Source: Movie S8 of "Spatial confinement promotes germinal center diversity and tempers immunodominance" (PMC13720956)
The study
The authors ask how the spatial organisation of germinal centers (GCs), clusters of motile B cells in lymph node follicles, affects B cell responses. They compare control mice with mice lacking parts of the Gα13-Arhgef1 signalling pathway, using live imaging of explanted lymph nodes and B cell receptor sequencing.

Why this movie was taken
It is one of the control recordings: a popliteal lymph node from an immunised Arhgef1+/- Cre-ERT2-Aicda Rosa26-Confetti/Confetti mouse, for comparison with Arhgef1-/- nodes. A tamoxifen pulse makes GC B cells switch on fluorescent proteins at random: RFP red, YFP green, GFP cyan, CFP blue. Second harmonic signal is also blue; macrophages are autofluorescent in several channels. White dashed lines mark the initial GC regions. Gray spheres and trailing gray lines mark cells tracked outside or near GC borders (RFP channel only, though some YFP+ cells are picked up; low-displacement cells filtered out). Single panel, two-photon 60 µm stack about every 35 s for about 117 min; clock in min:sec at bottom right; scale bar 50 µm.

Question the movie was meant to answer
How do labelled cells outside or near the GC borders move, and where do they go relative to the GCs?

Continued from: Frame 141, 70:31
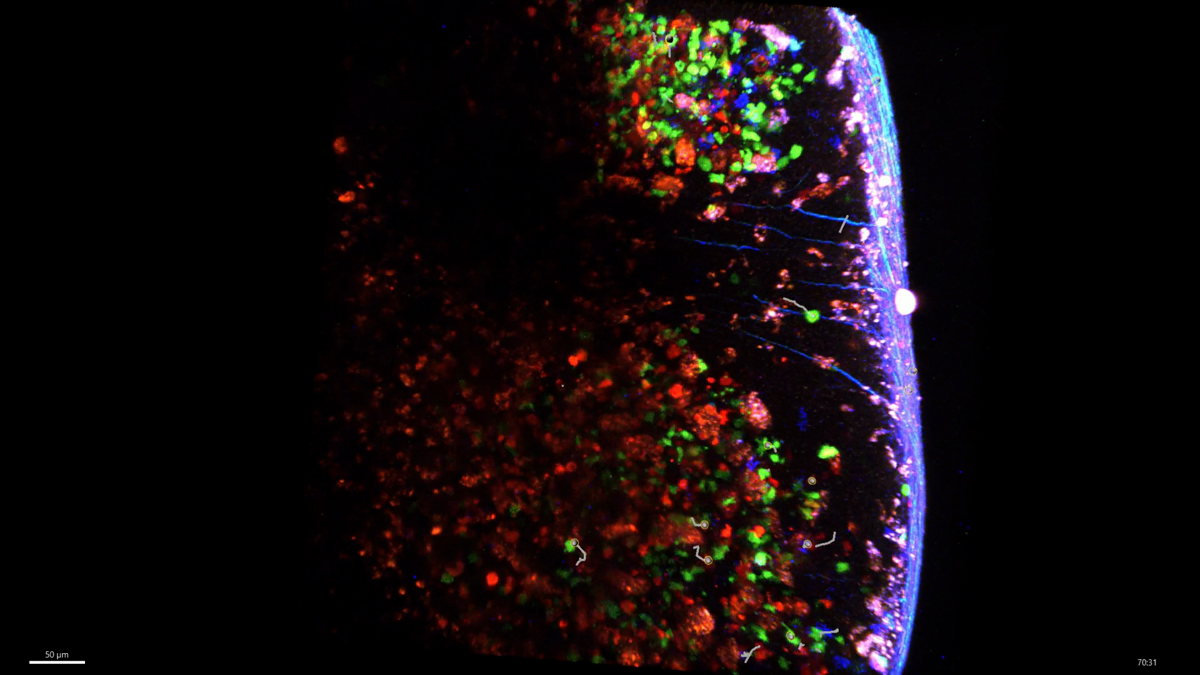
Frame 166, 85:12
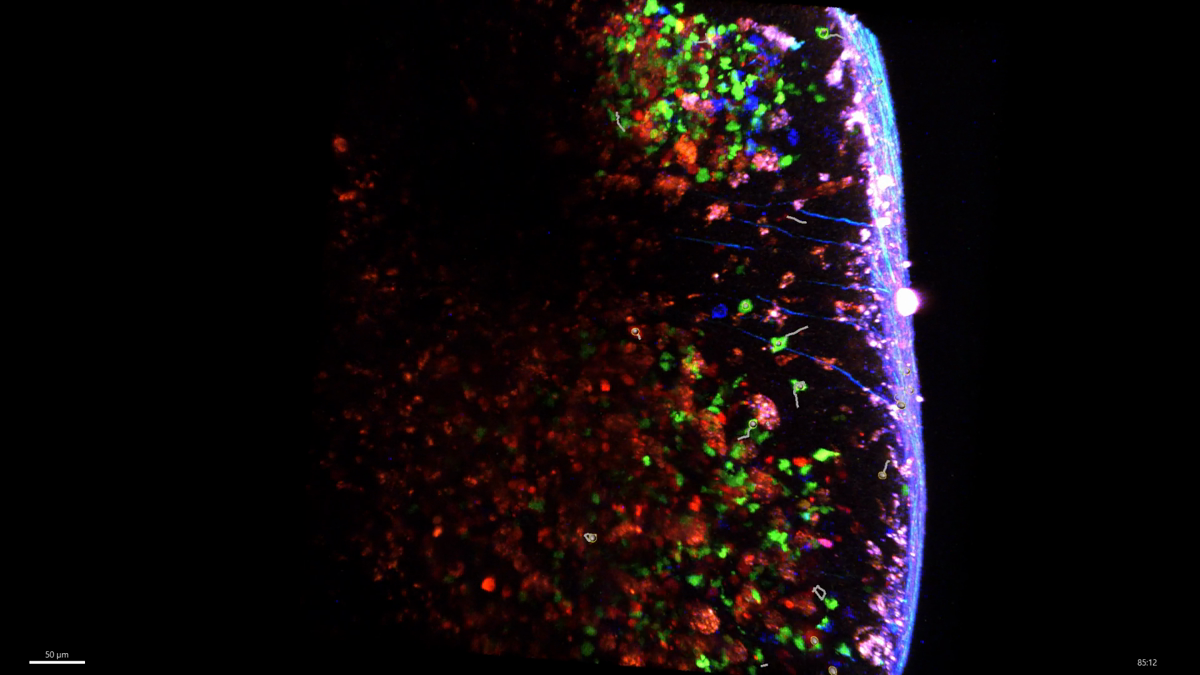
The YFP+ B cell that had made the long run toward the capsule turned around roughly 30 µm before reaching its lining. It slowed at about 74:30, reversed within a few minutes, and crawled about 50 µm back, ending between the GCs about 40 µm from the lower one. This weakens the idea that it was being guided to the outer follicle. In other work, GC-derived memory cells return from the subcapsular sinus guided by CCL21 (PMC9072412), but this one turned short of it. Alternating persistence and reversal fits search better, although a switch in attractant response remains possible.

A second YFP+ cell came into view beside the lower GC and crawled roughly 30 µm along the follicle into the gap between the GCs. Another appeared there next to a cell that is probably CFP+, so labelled cells of different origins share this corridor without visibly joining either cluster.

Around the lower GC, one tracked cell moved about 20 µm along the margin to a large macrophage-like body, while another looped in place. The bright YFP+ cell at the mottled macrophage-like body barely moved for 15 minutes, then stretched across it, which favours lasting contact over chance overlap. Both GCs remain compact.

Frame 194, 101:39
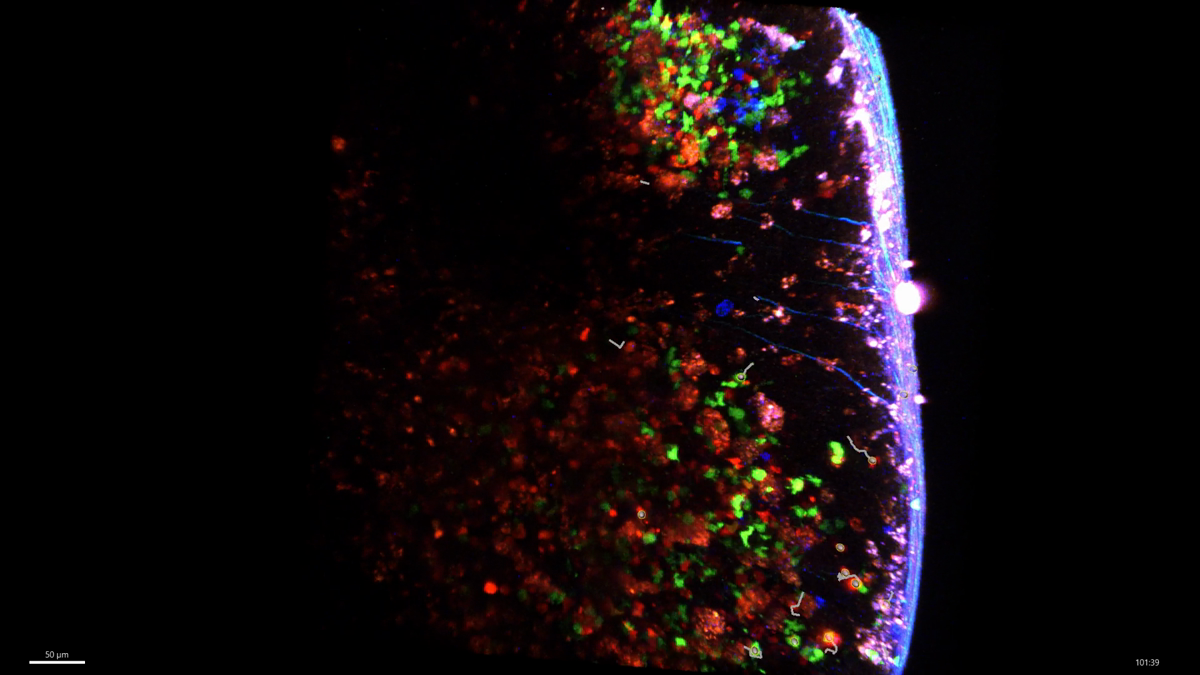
The YFP+ B cell that had turned back from the capsule has now reached the lower GC's fringe. It kept a low-turning path of about 45 µm over 16 minutes (under 3 µm per minute) and ends among other YFP+ cells, about 5 µm inside the border as drawn at the start. The same cell has crossed the follicle from near the upper GC, almost to the capsule, and then to the lower GC, in a little over an hour. It is the best candidate yet for a cell moving from the follicle to a GC, though it was first seen outside the upper GC, so this is not a proven transfer between GCs. Slow random drift or a difference in depth remains possible, and entry into the dense cluster is not shown.

Its neighbours did not follow: a second tracked YFP+ cell was lost within minutes, and the one beside the probable CFP+ cell lingered about ten minutes before it too disappeared.

Along the lower GC's capsule-facing side, an RFP+ cell came into view next to the parked YFP+ cell, then crawled roughly 40 µm toward the capsule. Farther along, one tracked cell ran nearly 50 µm along the margin in about five minutes and then hooked back, while another RFP+ cell circled locally. Both GCs remain compact.

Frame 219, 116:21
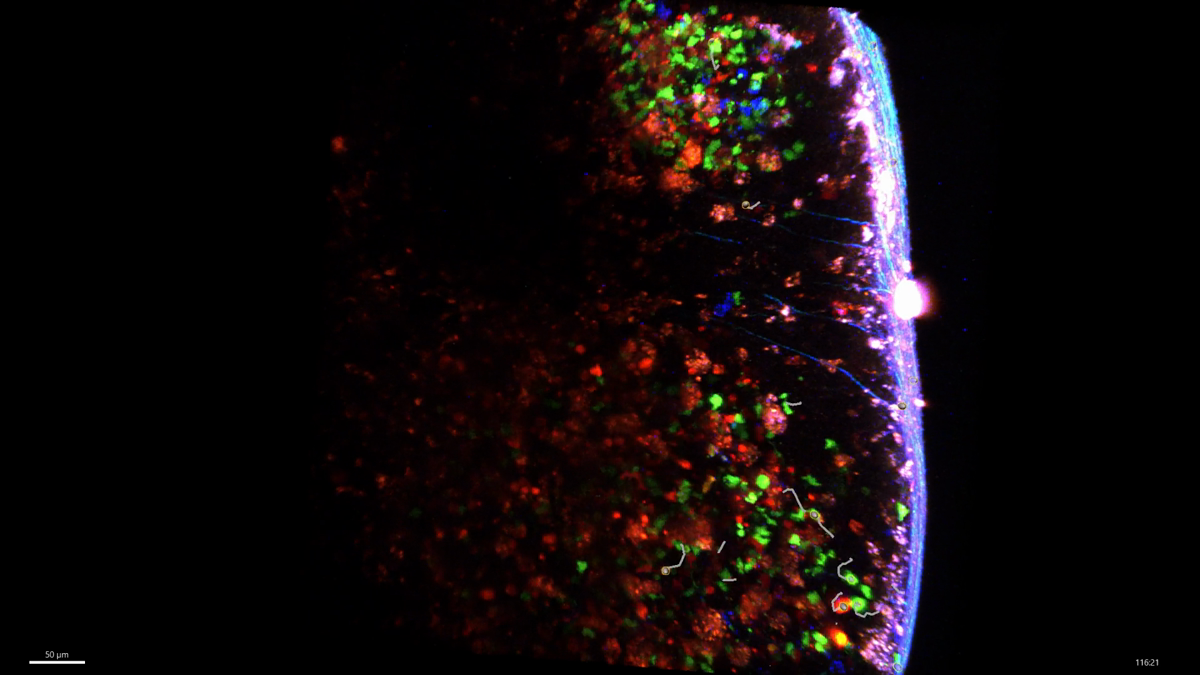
The B cells end the recording as they began, still exploring around two compact GCs. The cell that had crossed the follicle to the lower GC lost its track within minutes of reaching the fringe, among other YFP+ cells, so entry remains unproven. In the follicle, a YFP+ cell came into view near the probable CFP+ cell, stretched into a thin shape, then crawled roughly 20 µm to lie beside it. The CFP+ cell has hardly moved, so it may be resting or another cell type.

The YFP+ cell parked at the mottled macrophage-like body dimmed after about 110 minutes, leaving a faint YFP+ cell just beside the body, so it probably crawled off or sank rather than being engulfed there.

Along the lower GC's capsule-facing flank, one tracked cell moved about 30 µm outward as another edged inward, and several YFP+ cells gathered near the circling RFP+ cell. This crowd lies about 30 µm beyond the border drawn at the start, but nearby macrophages have themselves shifted that far toward the capsule, so it sits near the displaced margin and is little evidence of leakage. RFP and YFP have faded by about half, so some cells are now missed. Over two hours, neither cluster dispersed, as expected if one Arhgef1 copy maintains confinement; only the knockout comparison can test that.

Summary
GC B cells crawl continually but stay in clusters. In other work, Gα13 confines B cells to the GC, with Arhgef1 acting immediately downstream (PMC11362015), and one Arhgef1 copy appears sufficient here. Both GCs stayed compact from 0:00 to 116:21 while their cells reshuffled. Outside them, sparse labelled cells paused, ran and turned. Some patrolled the lower GC's flank (15:17–22:20). A tracked YFP+ cell left the upper GC by a little over 20 µm and came back to its border (24:40–35:15). A YFP+ cell and then an RFP+YFP+ cell reached the upper border at the same macrophage-like body (41:07–48:11), and probably the second continued inside it (58:46). One YFP+ cell could be followed for 68 minutes, from below the upper GC, almost to the capsule, and back to the lower GC's fringe (34:39–101:39).

Two cautions apply. Macrophages and GC edges shifted roughly 15–35 µm toward the capsule, so the initial borders are only approximate later. RFP and YFP faded by about half, RFP first, so the shift toward YFP in the upper GC is not clonal takeover, and some tracks may end because cells dimmed.

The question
This movie answers the question partly. Labelled cells outside the GCs move individually, with frequent turns and occasional runs of 50–70 µm or more, and share no destination. Some move along margins (15:17), some toward the capsule (37:37, 70:31), and some toward a GC (48:11, 101:39). Cells cross the drawn borders in both directions: outward and back at the upper GC (28:48–35:15) and lower GC (59:00–66:00), and apparently inward at both (48:11–58:46). These crossings are short and often reverse. After allowing for tissue shift, the share of bright YFP signal outside the borders rose from about 5% to 15% near 80 minutes and was back to 7% at the end, so no lasting dispersal is visible. Full entry or exit in three dimensions remains unproven, because the stack is projected and tracks end early. Some tracked objects may be macrophages. In one Arhgef1-/- recording from the same study (Movie S10), labelled cells spread between the outlined GCs and the borders become hard to make out, unlike here; one pair of movies cannot establish the effect.

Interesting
1. One YFP+ cell crossed the follicle, ran toward the capsule, turned about 30 µm short of its lining and reached the other GC's fringe (34:39–101:39). It may be searching, or changing its response to attractants; in other work, GC-derived memory cells go to the subcapsular sinus guided by S1P and return guided by CCL21 (PMC9072412). I am confident of the path and identity, unsure of cell type and cause. A memory marker, three-dimensional turning analysis against a random-walk model, and EBI2, CXCR5 or CCR7 blockade would test this.

2. A YFP+ cell stayed beside a mottled macrophage-like body outside the lower GC from about 65:00 to 110:00, and perhaps from 54:00, though its signal nearly vanished between. It then dimmed, with a faint YFP+ cell left beside the body. It could be antigen sampling, attempted engulfment, or overlap in depth. Confidence is moderate for association, low for function. A macrophage reporter, an apoptosis sensor and 3D contact measurements would separate these.

3. A bulge at the capsule brightened steadily from about 35:00, saturated by about 56:00 and kept growing to 116:21, and the nearby sinus lining brightened. Local laser damage is likely, and it could alter macrophages or cell guidance; the long-running YFP+ cell turned back not far from it. The brightening is clear, but any effect on migration is a guess. Lower laser power, a death dye and comparison of tracks near and far from the spot would test it.

